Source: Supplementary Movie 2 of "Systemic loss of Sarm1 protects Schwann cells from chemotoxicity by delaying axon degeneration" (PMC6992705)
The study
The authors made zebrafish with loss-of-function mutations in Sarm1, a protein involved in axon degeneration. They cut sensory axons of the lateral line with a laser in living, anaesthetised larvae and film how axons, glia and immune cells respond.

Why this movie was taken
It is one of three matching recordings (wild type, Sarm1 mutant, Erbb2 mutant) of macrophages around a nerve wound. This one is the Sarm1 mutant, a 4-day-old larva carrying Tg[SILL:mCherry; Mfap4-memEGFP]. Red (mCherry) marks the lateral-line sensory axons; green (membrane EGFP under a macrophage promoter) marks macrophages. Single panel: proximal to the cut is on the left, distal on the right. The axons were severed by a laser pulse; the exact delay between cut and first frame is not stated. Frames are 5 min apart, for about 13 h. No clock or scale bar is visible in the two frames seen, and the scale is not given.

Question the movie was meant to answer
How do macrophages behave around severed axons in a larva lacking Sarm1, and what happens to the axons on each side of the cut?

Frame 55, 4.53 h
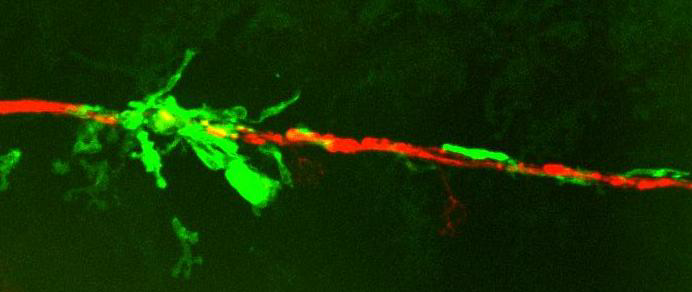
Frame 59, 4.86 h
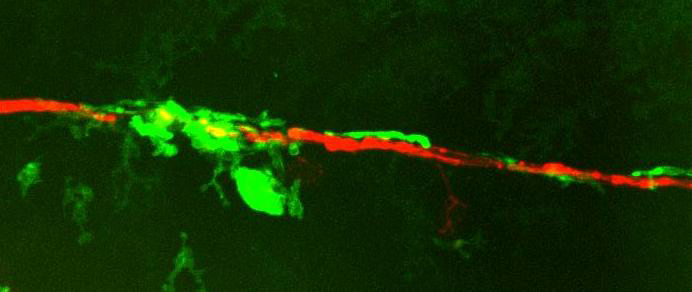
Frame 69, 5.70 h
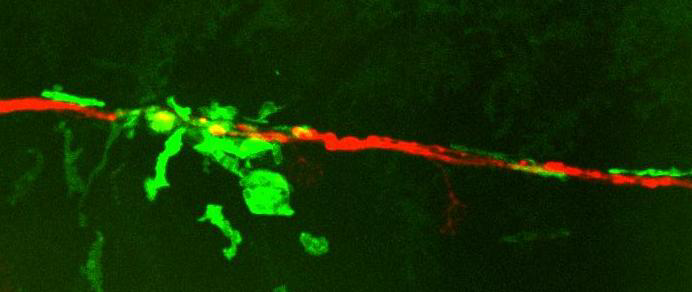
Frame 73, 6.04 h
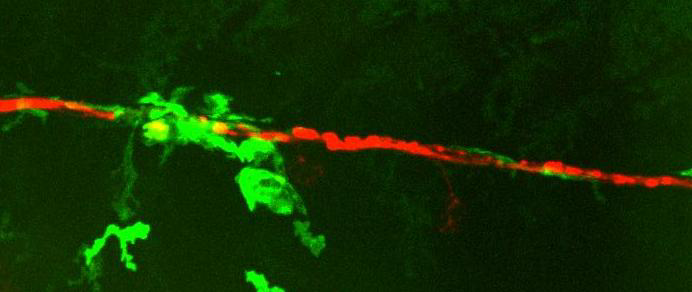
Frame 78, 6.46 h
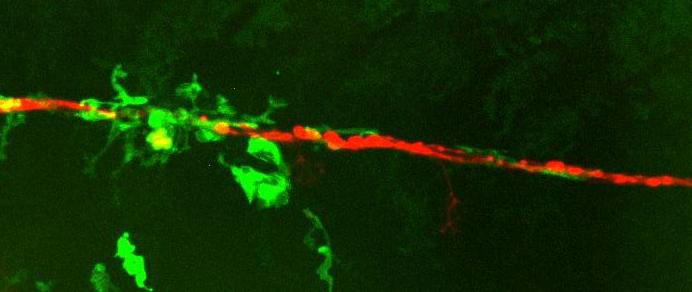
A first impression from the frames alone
The 'vacuolated giant macrophage' may be several packed macrophages that later separate. Seen: a very large, bright body emerges at about 4.45 h, shows parallel dark slots at 5.70-6.04 h, has a clear cleft at 6.29-6.63 h, and is a stack of separate rounded bodies by 7.80 h. My notes read the slots as vacuoles. Inference: some slots could be borders between cells in a compact aggregate, or the body could be a multinucleate or dividing cell coming apart. A macrophage aggregate that moves off the nerve together and then disperses would differ from one cell digesting cargo.

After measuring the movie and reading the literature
Giant macrophage may be a packed cell clump
In one injured fish, a very large bright immune-cell body beside a cut nerve came apart into two or three pieces that stayed in place; it is more likely several packed cells than one giant cell, but the number of cells could not be counted.

Cell number, the key question, cannot be tested here: the label is membrane only and the movie is one 2D panel. What follows concerns one body in one larva.

The large body is real. It starts as a thick column leaving the macrophage crowd on the nerve at frames 51-54 and is a detached rounded object by frames 55-57. None of 307 isolated macrophage detections in three movies reaches its size, though these are repeated sightings and leave out crowded wound cells. Its interior is display-saturated at first. As it dims, dark slots appear; the main one is found in 8 of 8 frames 67-74.

One step in the first reader's sequence is wrong. The cleft at 6.3-6.6 h is the gap to a separate object on the nerve side, dark in 31 of 31 frames 57-87. The large body stays one piece in 30 of 31 frames to 87, then is in two or three pieces in 15 of 17 frames 88-104. The pieces rejoin at times and do not scatter: small remnants remain nearby almost to the end, partly outside the first outline.

I favour several packed macrophages, at about 55%. The body comes from a crowd, is unusually large, sheds one thin branched cell from its corner or from the adjoining strands, and ends as several lobes. The evidence against is substantial. The lobes share a dim bridge, the slots cannot be followed into the final separation, and 15 of 107 single macrophages also break into two or more lobes under a similar measure. A single large phagocyte with unlabelled cargo stays a serious rival. It is not filled with labelled axon, since red in it is near background. Its dimming accompanies thinning of the whole wound crowd.

Cause and function are untested. In the one wild-type movie a larger oblique slit-bearing mass develops below the cut and macrophages line fibre-shaped spaces, which suggests collateral muscle damage and argues against a Sarm1-specific effect. Here 45 of 66 late remnants share an oblique direction, but muscle direction could not be read. The Erbb2 movie shows no detached body in the frames sampled.

The paper plots macrophage number, contact time and engulfed size only (Fig. 2). Figures 1, 5, 6 and 8 and Supplementary Fig. 4 show no macrophages. The nearest opened paper, PMC12886890, already describes dense macrophage clusters and stationary fibre-encasing macrophages in zebrafish muscle injury. What is left is the condense-then-separate sequence, seen once. A nuclear macrophage reporter with a muscle label would settle it.

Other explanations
(a) One very large phagocyte with unlabelled cargo, slots as vacuoles: about 27%. For: lobes rejoin, dim bridge at frames 91-93, U shape at 99-100, and 15 of 107 isolated macrophages also look multi-lobed at T150. Against: size exceeds 307 of 307 isolated detections, though an engorged wound cell may be larger than those. Not filled with axon debris: mean red 17-19 against 12 in nearby background, while yellow cells reach 241-255.
(b) Fused multinucleate giant cell that later fragments: about 5%. Untested. In PMC6899018 giant cells were not detected after acute pull-through injury.
(c) Cell division: about 3%. Against: up to three pieces, reversible separation.
(d) Overlap in projection of independent cells: about 10%. Depth untested; against, a compact outline held about 1.5 h.
Slots as cell borders or lumens: undecided.

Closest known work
Nearest: PMC12886890 (opened, passages), zebrafish tail amputation: dense macrophage cluster at the cut at about 24 h, vesicle-filled 'cluster' cells and stationary elongated cells encasing muscle fibres. Same: compact clusters, stationary fibre-oriented cells. Different: amputation, not laser nerve cut; passages read do not follow one body through condensation and separation. That sequence, in one larva, is what is left as new.
PMC5031802 (opened, passages): macrophages remove 92% of laser-killed zebrafish myofibres within 20 h; no clump described in the passages read.
PMC9503817 (opened, passages): brain puncture; vacuolated macrophages cluster and overlap as a honeycomb.
PMC6899018 (opened, passages): macrophage fusion at sutures, nuclei labelled; chronic foreign body.
PMC3780720 and PMC4214607: seen in searches, not opened.

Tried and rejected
Cleft at frames 76-80 as the split: rejected, the gap is there in 31 of 31 frames 57-87.
Axon debris as main cargo: not supported.
Sarm1-specific behaviour: not supported; a comparable mass is in the one wild-type movie, though its separation was not followed.
Lobe count as proof of several cells: weakened by the control, 15 of 107 isolated macrophages here, 3 of 61 in wild type and 10 of 139 in Erbb2 also show two or more lobes.
Muscle direction at the body: not measurable in this movie (46 degrees, coherence 0.26) against coherence 0.57-0.60 in wild type.
Dispersal: not seen; two small remnants stay near the original place. But occupancy of the original footprint falls to 0.04-0.20 late even after drift correction, so they are small and lie partly outside the first outline.
Slot counting before frame 64: blocked by saturation.

